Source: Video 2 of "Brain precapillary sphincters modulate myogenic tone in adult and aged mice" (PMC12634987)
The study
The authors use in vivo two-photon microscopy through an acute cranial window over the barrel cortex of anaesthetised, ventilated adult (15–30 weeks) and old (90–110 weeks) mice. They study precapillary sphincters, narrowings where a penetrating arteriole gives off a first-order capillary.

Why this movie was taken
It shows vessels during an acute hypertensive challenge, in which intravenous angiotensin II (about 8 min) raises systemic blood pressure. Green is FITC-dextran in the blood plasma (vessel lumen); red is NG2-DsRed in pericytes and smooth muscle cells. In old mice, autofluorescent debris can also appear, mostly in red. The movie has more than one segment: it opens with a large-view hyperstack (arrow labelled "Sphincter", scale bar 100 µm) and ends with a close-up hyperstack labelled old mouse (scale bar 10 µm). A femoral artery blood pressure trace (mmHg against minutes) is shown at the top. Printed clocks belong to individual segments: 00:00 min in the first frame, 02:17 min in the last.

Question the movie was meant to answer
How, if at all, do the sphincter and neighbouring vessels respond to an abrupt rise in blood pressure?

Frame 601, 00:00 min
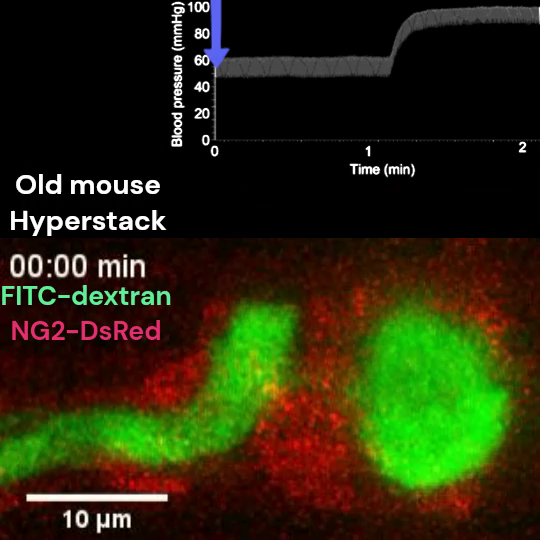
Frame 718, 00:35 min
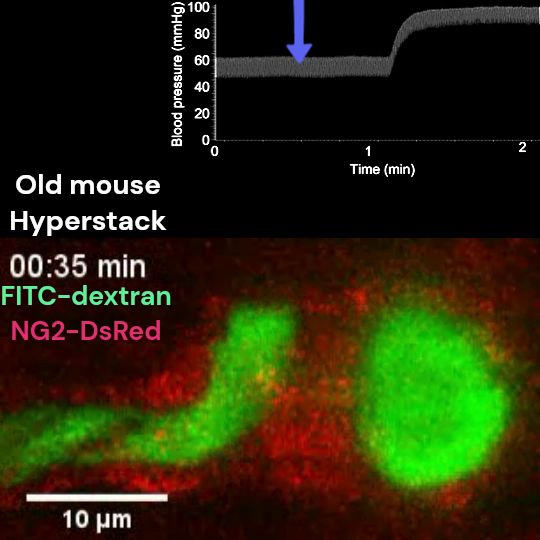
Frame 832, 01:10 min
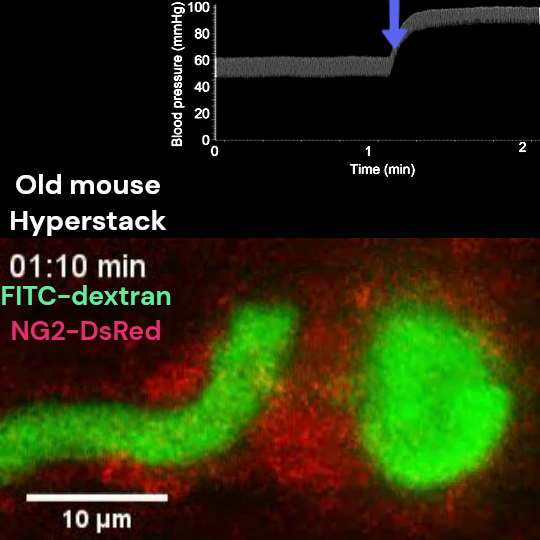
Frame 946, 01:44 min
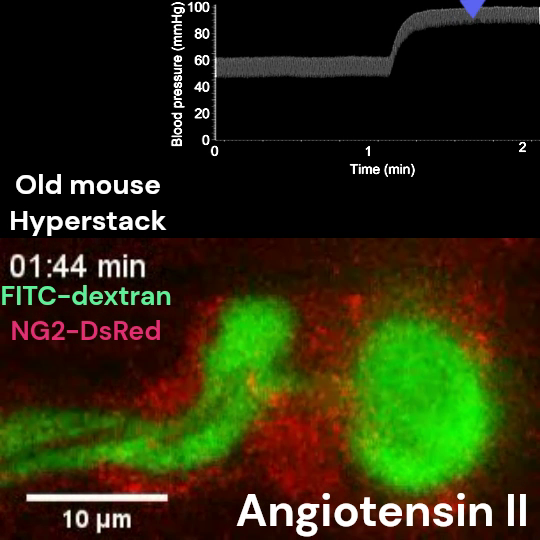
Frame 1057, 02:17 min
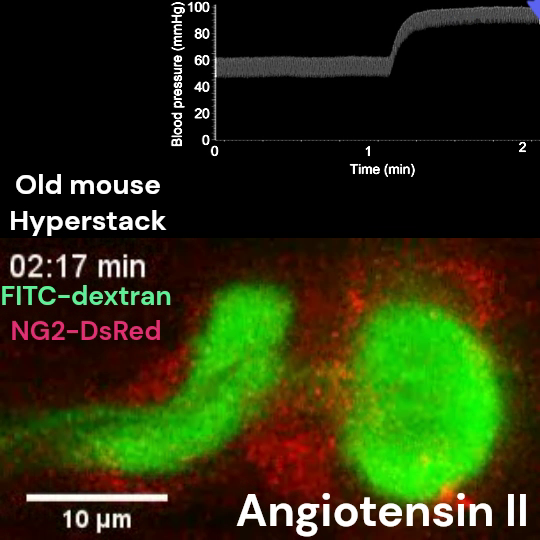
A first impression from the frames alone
Two-phase response in old vessels: brief constriction, then dilation beyond resting calibre while pressure is steady. Seen: both lumens are smallest around 01:27-01:40, then end wider than baseline (capillary about 3.8 to 2.8 to 4.4 µm; arteriole about 11.8 to 11.1 to 12.8 µm), although pressure has levelled off. Established: myogenic constriction develops over seconds and is normally sustained. Inference: early escape from tone, wall creep or a dilator signal could explain it. Visible vessel displacement means that a focal excursion must be excluded.

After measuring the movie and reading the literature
Old-mouse vessels narrow, then widen past rest
In one old mouse, a brain arteriole and the capillary it feeds narrow soon after a drug-induced rise in blood pressure and then widen past resting size, clearly in the capillary and only unevenly in the arteriole; the paper already plots this shape for two other arterioles, one adult and one old.

Tests that could not be run come first: no mural calcium, passive diameter, raw depth stack or second comparable old-mouse movie is available, so the cause is untested. One test went partly against the reading: the arteriole's late widening is uneven. Its short axis shows no overshoot at one of three thresholds and +3 to +4% at the others, and one chord stays within baseline range.

What is seen concerns one arteriole and one capillary in one old mouse. After the pressure rise both narrow: arteriole equivalent diameter 12.34 to 11.36 µm and capillary 3.60 to 2.70 µm. They then reach 13.00 and 4.46 µm. Narrowing lies outside the baseline range in 11 of 11 measures and late widening in 10 of 11; capillary widening is outside it in 5 of 5. Duplicate frames were removed and lumen brightness is steady. Tissue moves by 0.5-1.1 µm, so tilt or depth may add to the arteriole's widening.

Displayed pressure rises from 68 s and is nearly level at about 100/90 mmHg from 90 s. Narrowing begins near 78 s, is deepest near 91 s, and crosses rest between about 107 and 120 s. Pressure is not plotted for the last ten seconds.

The best reading is a myogenic constriction that is then overcome (about 60%). Level pressure during the reversal leaves a dilator signal as the main rival.

It does not repeat elsewhere in the movies. The adult close-up's bulb only widens, and its arteriole narrows slightly and stays so, though that plane dims. Of three pial sites one dips and returns, without overshoot. Video 3, an ablated leaking vessel, widens without a consistent dip. Video 1 has no recording during a challenge.

The source paper already holds the arteriole result. Fig. 3c plots narrowing then widening beyond rest in one adult and one old mouse, whereas Supplementary Fig. 4a plots maintained constriction: 2 of 3 plotted traces. The text says the myogenic response is overpowered and that sphincters and capillaries dilate at peak, without describing two phases in the passages read. The adult example means this is not shown to be a feature of ageing. The nearest other paper opened, PMC12543325, reports dilation above 100 mmHg in one mouse group while controls stay constricted.

What is left is the capillary sharing both phases and a hint that recovery starts near the sphincter. The order is not consistent across measures and rests on a single vessel pair, so interest is low.

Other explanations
1. Active dilator signal or flow-linked dilation after constriction: ~20%. For: dilation at level pressure; low resting pressure (~55 mmHg). Against: no such signal measured; group red-cell velocity and flux are raised during the challenge (Fig. 4c,d), not lacking.
2. Depth, tilt or displacement artefact producing much of the arteriole overshoot: ~14%. For: shifts of 0.5-1.1 µm, red correlation down to 0.93, growth mainly along the long axis. Against: stated 3D drift correction and maximum projection, steady brightness, capillary widening in 5 of 5 measures, short-axis narrowing at 3 of 3 thresholds. Cannot be excluded without the raw stack.
3. Fading of direct angiotensin II constriction alone: ~5%. Against: would return calibre to rest, not raise the capillary by 20-24%.
4. Spontaneous vasomotion: ~1%. Baseline 9-image windows stay within ±1.3% for arteriole diameter; but only 68 s of baseline.

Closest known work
Nearest: PMC12634987 (source, opened). Same experiment; Fig. 3c has the arteriole two-phase shape in one adult and one old mouse. Left as new: a first-order capillary showing both phases, and reversal while displayed pressure is level.
PMC12543325 (opened, passages): two-photon parenchymal arterioles during angiotensin II rises in middle-aged mice; above 100 mmHg, blood-pressure-variability arterioles dilate while controls stay constricted. Same constriction/dilation contrast, but against pressure level, not in time at level pressure.
PMC8339585 (seen in search only, not opened): review describing myogenic tone as a steady-state activity; background only.

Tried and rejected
Threshold and brightness artefact: rejected for narrowing (three thresholds, steady core); the arteriole overshoot weakens on the short axis and vanishes at threshold 60. Label overlap: rows below 256 masked. Duplicate frames: removed. Translation: measured; a pure shift cannot change area, but depth or tilt can.
Adult close-up re-measured: bulb widens 6.1 to 7.75 µm with no dip; arteriole chord 16.7 to 16.1 µm and area 117 to 103 µm² stay low. This plane dims (core 76 to 53), so area is weak evidence.
Large view: three pial sites; left dips 28.1 to 26.7 µm and returns to 28.1, without overshoot; mid and right only widen.
Video 3 re-measured by area: capillary and arteriole rise with no consistent dip at three thresholds each; vessel is ablated and leaking and first chord fits were unreliable.
"Old vessels" as an ageing effect: unsupported, since the adult Fig. 3c trace has the same shape. Six literature searches found no two-phase time course at level pressure.

